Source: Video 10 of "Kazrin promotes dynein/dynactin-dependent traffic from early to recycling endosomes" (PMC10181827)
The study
The authors made kazrin-knockout (kazKO) mouse embryonic fibroblasts with CRISPR-Cas9 and compared them with wild-type cells, and with knockout cells re-expressing GFP-tagged kazrin C, to test whether kazrin has a role in the endocytic pathway.

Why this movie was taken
It is part of a live-imaging comparison of endosome motility; this file shows the kazKO cells, without re-expressed kazrin. Cells were loaded at 16 °C with Texas Red-transferrin, a fluorescent endocytic cargo, so that it collected in early endosomes, then imaged immediately after the shift to 37 °C in medium with unlabelled transferrin. The single channel, shown white on black, is Texas Red-transferrin. Four separate cropped fields from different cells sit side by side, divided by thin white lines; each is about 12.8 × 12.5 µm. Frames are background-subtracted, aligned, lightly smoothed maximum-intensity projections of spinning-disk confocal Z-stacks, taken every 3 s for about 90 s. No clock or scale bar is printed; cell edges and nuclei are not marked.

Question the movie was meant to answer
How do transferrin-loaded endosomes move in cells lacking kazrin: how far, how fast and along what kinds of path?

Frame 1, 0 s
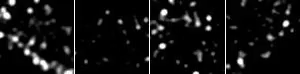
Each of these four kazrin-knockout fibroblasts carries transferrin in its early endosomes, the first sorting stations after uptake. Iron-loaded transferrin binds its receptor, enters through clathrin-coated pits and reaches endosomes, where acid strips the iron; receptor and transferrin then leave in narrow tubules and return to the surface, directly or through recycling endosomes near the nucleus. At 16 °C uptake continues but onward transport is slowed, so cargo accumulates early. Warming releases that brake, and in animal cells dynein typically carries such endosomes inward along microtubules, while kinesins pull outward. The experiment asks how this movement proceeds without kazrin.

At the start, the cargo sits in separate compartments of very unequal load, from faint specks to bright bodies about 1 µm across, a size inflated by blur. One cell has a crowded row of bright endosomes, whereas its neighbour in the montage holds only a few. Some endosomes are not round: one trails a faint process about 2 µm long, and another cell has elongated, seemingly linked structures. These may be sorting tubules or membrane drawn out by motors, though projection can make separate endosomes appear joined. A single frame cannot show motility, and without marked nuclei, inward and outward cannot be assigned.

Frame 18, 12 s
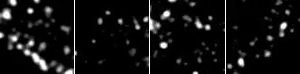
Over these 12 s the kazrin-knockout endosomes remodel more than they travel. Most bright bodies stay within about half a micrometre of where they began, and the crowded row barely shifts. That is far short of the long runs at 1–2 µm/s seen in HeLa and RPE cells, but even there most early endosomes move only short distances at any moment (PMC3167862), so a quiet 12 s is not by itself a defect. One endosome in the third cell does jump about 0.8 µm in the last interval to touch a cluster at the edge of its field.

The faint bridge between two endosomes in that cell, about 3–4 µm long, thins, loses contact with the far one by 8 s, and by 10–12 s leaves a small separate body beside the bright one. This favours a real tubule that retracted and probably broke, as in cargo sorting, although part could have left the imaged volume. The bright endosome itself shifts about 0.5 µm toward its former partner. A nearby elongated compartment becomes beaded and then dims, and one elsewhere rounds up. The tailed endosome in the sparse cell keeps its process. Tubulation therefore persists without kazrin; whether motility is impaired needs the wild-type comparison.

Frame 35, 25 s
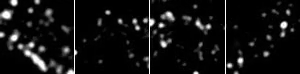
Kazrin-knockout endosomes keep working mainly through contact and separation, with little long-range travel. In the sparse cell, the process on the tailed endosome thickens, then between 19 and 22 s resolves into a second round body about 1.3 µm from the first. Cargo probably gathered in the process and the neck narrowed or broke, though the two still lie close enough that a thin link could persist.

Elsewhere contacts increase. Two bodies in the crowded row lose the gap between them by 19 s, yet the pair neither shortens nor rounds up, so tight apposition is as likely as fusion. In the third cell, the endosome that held the bridge advances another 0.5 µm, and the small body left from the bridge merges with it as a side lobe. There too, a bright endosome extends toward a dim neighbour, while another separates from the cluster at the field's edge.

An elongated compartment also brightens suddenly in the third cell at 19 s, next to a dim pair, and shifts about half a micrometre to touch it by 22 s. By 25 s it is gone, but the pair is no brighter than at 19 s, so departure in depth is at least as likely as joining. At about 0.2 µm/s the approach could be a short motor-driven run.

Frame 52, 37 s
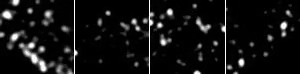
The knockout endosomes keep budding and separating, and one now relocates as a whole. In the sparse cell, an endosome with a thin process moves along the course of that process, nearly 1 µm from 25 to 37 s and most of it in the last interval. Its old site empties while the total cargo is about unchanged, so the body itself has moved, as expected if a motor pulls a membrane tip and the rest follows.

The two bodies in the crowded row that had closed up come apart again by 33–37 s, keeping their places. That favours tight apposition over the fusion considered earlier.

In the third cell, the bright body at the field's edge elongates at 29 s and resolves into two by 35 s, about 1.5 µm apart. This could be fission or two overlapping endosomes moving apart. Nearby, a large endosome loses its side lobe, which dims into a faint strand at 35 s and leaves a rounder body. Cargo probably left through a tubule.

In the crowded cell, another endosome sends out a thin extension about 1.5 µm long. Motors pulling on membrane would explain it, but microtubules are not seen. A bright endosome also enters the third field from its edge.

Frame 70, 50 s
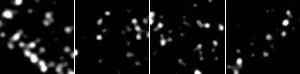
The knockout endosomes continue to divide and reshape, and a few make slow local moves while the crowded row holds its place. In the sparse cell, the relocating endosome goes on to about 1.7 µm from its start by 47 s, then dims abruptly at 50 s, by fragmenting or leaving the imaged depth. Beside it, the middle of the resolved pair puts out a side lobe at 41 s, and a third body lies just beyond by 44 s, possibly budded from it.

In the third cell, the bent compartment splits by 41 s. One half rounds into a bright body by 48 s, still close to its elongated partner, as expected when membrane under tension breaks and relaxes. Nearby, an endosome gains a stubby process about 1 µm long from 44 s, either a growing tubule or a dim neighbour that docked.

Load also changes abruptly. A bright endosome in the third cell dims at 48 s and is gone by 50 s, while in the sparse cell a bright body replaces a faint one at 44 s and then stays put. Neither shows a sideways run, so movement in depth is likelier than release or fusion.

In the fourth cell, the brightest endosome moves about 0.6 µm off a neighbour that stays put, widening their spacing to nearly 2 µm. At 50 s a strand and a body from the edge meet another bright endosome, showing contact but not fusion.

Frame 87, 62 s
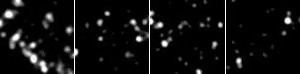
The knockout endosomes keep dividing and changing load, and one shows slow directed movement. In the fourth cell, the brightest endosome advances another 0.5 µm by 62 s, about 1 µm since 37 s, closing on a dim neighbour that stays put until the two touch.

In the sparse cell, the lowest of three chained endosomes elongates toward its dimming middle neighbour at 57 s, then rounds up by 60 s with about twice its load at 50 s, and stays so. Transfer through fusion or a brief neck could contribute, but it gains several times more than the middle one loses, so most of the added load probably came from another depth or an unseen source. A faint strand from the middle body persists to the field's edge.

The third cell shows the reverse: a bright endosome with a side process becomes small, dimmer bodies by 60 s, probably by fission, while a nearby strand arches to about 2 µm and partly fades.

In the crowded cell, an elongated endosome and its neighbour become one curved profile from 54 s. In the fourth, the edge body joins the bright endosome or leaves the field at 57 s, and two others dim within seconds while bright ones persist. Uniform bleaching cannot explain that; movement in depth or fragmentation could. Long sideways runs remain absent.

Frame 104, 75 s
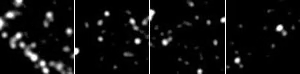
One knockout endosome now reverses and makes a sustained directed excursion. In the fourth cell, the brightest endosome, which had been closing on a dim neighbour, turns back and travels nearly 2 µm in 13 s, about 0.5 µm in the first step and nearly 0.8 µm in the last, while the smaller bodies beside it barely move. That rules out drift of the cell. Endosomes on microtubules are known to switch direction at times (PMC4071412), so a change in the balance of opposing motors or recoil from a tether could explain it. A faint link to a second neighbour appears at 68 s; by 75 s the two touch but stay distinct, so contact is clear and fusion is not.

In the third cell, a bright endosome shifts onto the edge cluster by 67–68 s and leaves a dim remnant by 73 s, as in fusion or exit from the field. A two-lobed endosome there rounds up, and the arched strand fades.

In the crowded cell, the lowest endosome of the row, already two-lobed, resolves into two bodies more than 1 µm apart, probably by fission or separation of a docked pair. The curved profile begins to part into two still-touching bodies, so the joining noted at 62 s was probably not lasting fusion. Another endosome there extends a process about 1 µm long.

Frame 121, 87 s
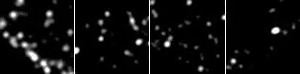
The knockout endosomes are still dividing, and the largest movers stay slow and short-range. In the fourth cell, the brightest endosome withdraws about 0.8 µm from the neighbour it had reached, mostly after 81 s. The neighbour stays put, so that contact did not end in fusion. Another bright endosome in this cell shifts about 0.7 µm the same way while its small companions hold still, which argues against drift. Motors pulling along similarly oriented tracks could explain both, though the tracks are unseen.

In the third cell, the endosome at the field's edge elongates at 81 s and parts by 85–87 s into a bright body and a dimmer, elongated one. Another stretches, becomes bright and compact at 85 s, then gives two dim bodies about 1 µm apart, probably by fission, although separation of overlapping endosomes remains possible.

In the crowded cell, an endosome advances about 0.6 µm in the direction its process points, while the process thins to a faint strand and the body rounds up. A process that leads the way suggests membrane pulled ahead of the body as well as tubular sorting. Two smaller endosomes close by have also crept the same way since 50 s, so a local shift of cytoplasm may contribute; the row barely moves.

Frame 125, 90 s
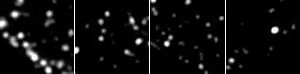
The knockout endosomes end as they behaved throughout, reshaping with only short displacements. In the sparse cell, the chained endosome pulls in toward its bright centre and a clearer gap opens to its lower neighbour, while another endosome draws its dim side out into a process somewhat under 1 µm long. Both fit tubular sorting and membrane tension. In the fourth cell, the largest endosome rounds up and nearly stops, while the second mover advances another 0.3 µm the same way, so its slow directed run continues. A round endosome at the edge of the third field also moves about 0.4 µm.

In the crowded cell, the endosome at the field's edge brightens sharply within 3 s, probably by entering the field or focal stack, though fusion is possible. The row keeps its place.

Over 90 s, sorting-like tubules and some directed movement, including a reversal, persist without kazrin. The largest clear excursion is about 2.7 µm, and most endosomes stay within about half a micrometre. Whether that is a defect, for instance in motor coupling, needs the wild-type and rescued cells.

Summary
Transferrin enters on its receptor, collects in early endosomes, then leaves in tubules for recycling, while microtubule motors normally reposition the endosomes. In these kazrin-knockout fibroblasts, early endosomes stayed active after warming but remodelled more than they travelled. By 12 s a bridge between two endosomes in the third cell had thinned and apparently broken. In the sparse cell, a tailed endosome had resolved into two bodies by 25 s. From 29 to 50 s, endosomes elongated, separated and lost side processes, as in sorting by tubules and fission, although overlap in projection explains some cases. Around 60 s, one endosome in the sparse cell doubled its load, by far more than its dimming neighbour lost, so transfer explains little of it. The crowded row largely kept its place, its members meeting and parting. Directed movement was scarce but present: an endosome in the sparse cell followed its own process for about 1.7 µm by 47 s, and the brightest endosome in the fourth cell advanced about 1 µm, then reversed at 62 s. Several bodies appeared or vanished, probably by moving in depth. Total signal roughly halved in the third and fourth fields but nearly doubled in the sparse one. Wild-type fields diverge in the same way, so these totals do not measure recycling.

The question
The movie answers this for the knockout cells. Among about 120 endosomes followed for at least 15 s, the typical greatest displacement was about 0.5 µm, and about one in five exceeded 1 µm; the rest wobbled, stretched or touched neighbours. The largest clear excursion was about 2.7 µm, by the brightest endosome in the fourth cell from 62 to 90 s, at roughly 0.1 µm/s on average with faster steps near 0.25 µm/s. Paths were local, with occasional short, fairly straight runs and one clear reversal. No long, fast run was seen, but 3-s sampling, small fields and projection could hide fast or vertical ones.

In the matching wild-type recording, followed the same way, the typical greatest displacement was about 1.0 µm and about half the endosomes exceeded 1 µm, so reduced motility in the knockout is supported. It rests on four fields each, and crowding can inflate such tracks. Knockout cells with GFP alone and with GFP-kazrin C were not clearly separated this way (about 30% above 1 µm in both), so rescue is not shown here. Inward direction cannot be judged. In HeLa cells dynein drives most long inward runs, while most endosomes move only short distances at any moment (PMC3167862). Weakened dynein coupling would fit, but nothing here reports it.

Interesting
1. Endosomes in the crowded row closed up by 19–25 s but separated by 33–37 s, another joined pair began to part at 75 s, and the brightest endosome in the fourth cell touched two neighbours in turn and left both. Tethering may outlast or fail to proceed to fusion. The contacts are fairly certain, the lack of fusion less so. Two-colour transferrin loading with content-mixing and super-resolution imaging would test it.

2. Thin processes formed, thinned and separated throughout, so kazrin seems dispensable for tubulation itself. In the sparse and crowded cells an endosome then moved the way its process pointed, as if pulled by the tip. I am moderately confident of the first and less so of the second; rates are unknown. Fast volumetric imaging with sorting-nexin, actin and microtubule markers, comparing tubule lifetime, scission and movement in all genotypes, would test it.

3. The brightest endosome in the fourth cell crept about 1 µm one way from 37 s, then turned and moved 2.7 µm back; a second bright one later moved in a similar direction while small neighbours mostly stayed. Opposing motors may engage alternately, favour large endosomes, or recover slowly from 16 °C. The reversal is certain, its cause is not, with two endosomes in one cell. Longer tracking with labelled microtubules and dynein, with and without the cold block and with nocodazole, would separate these.

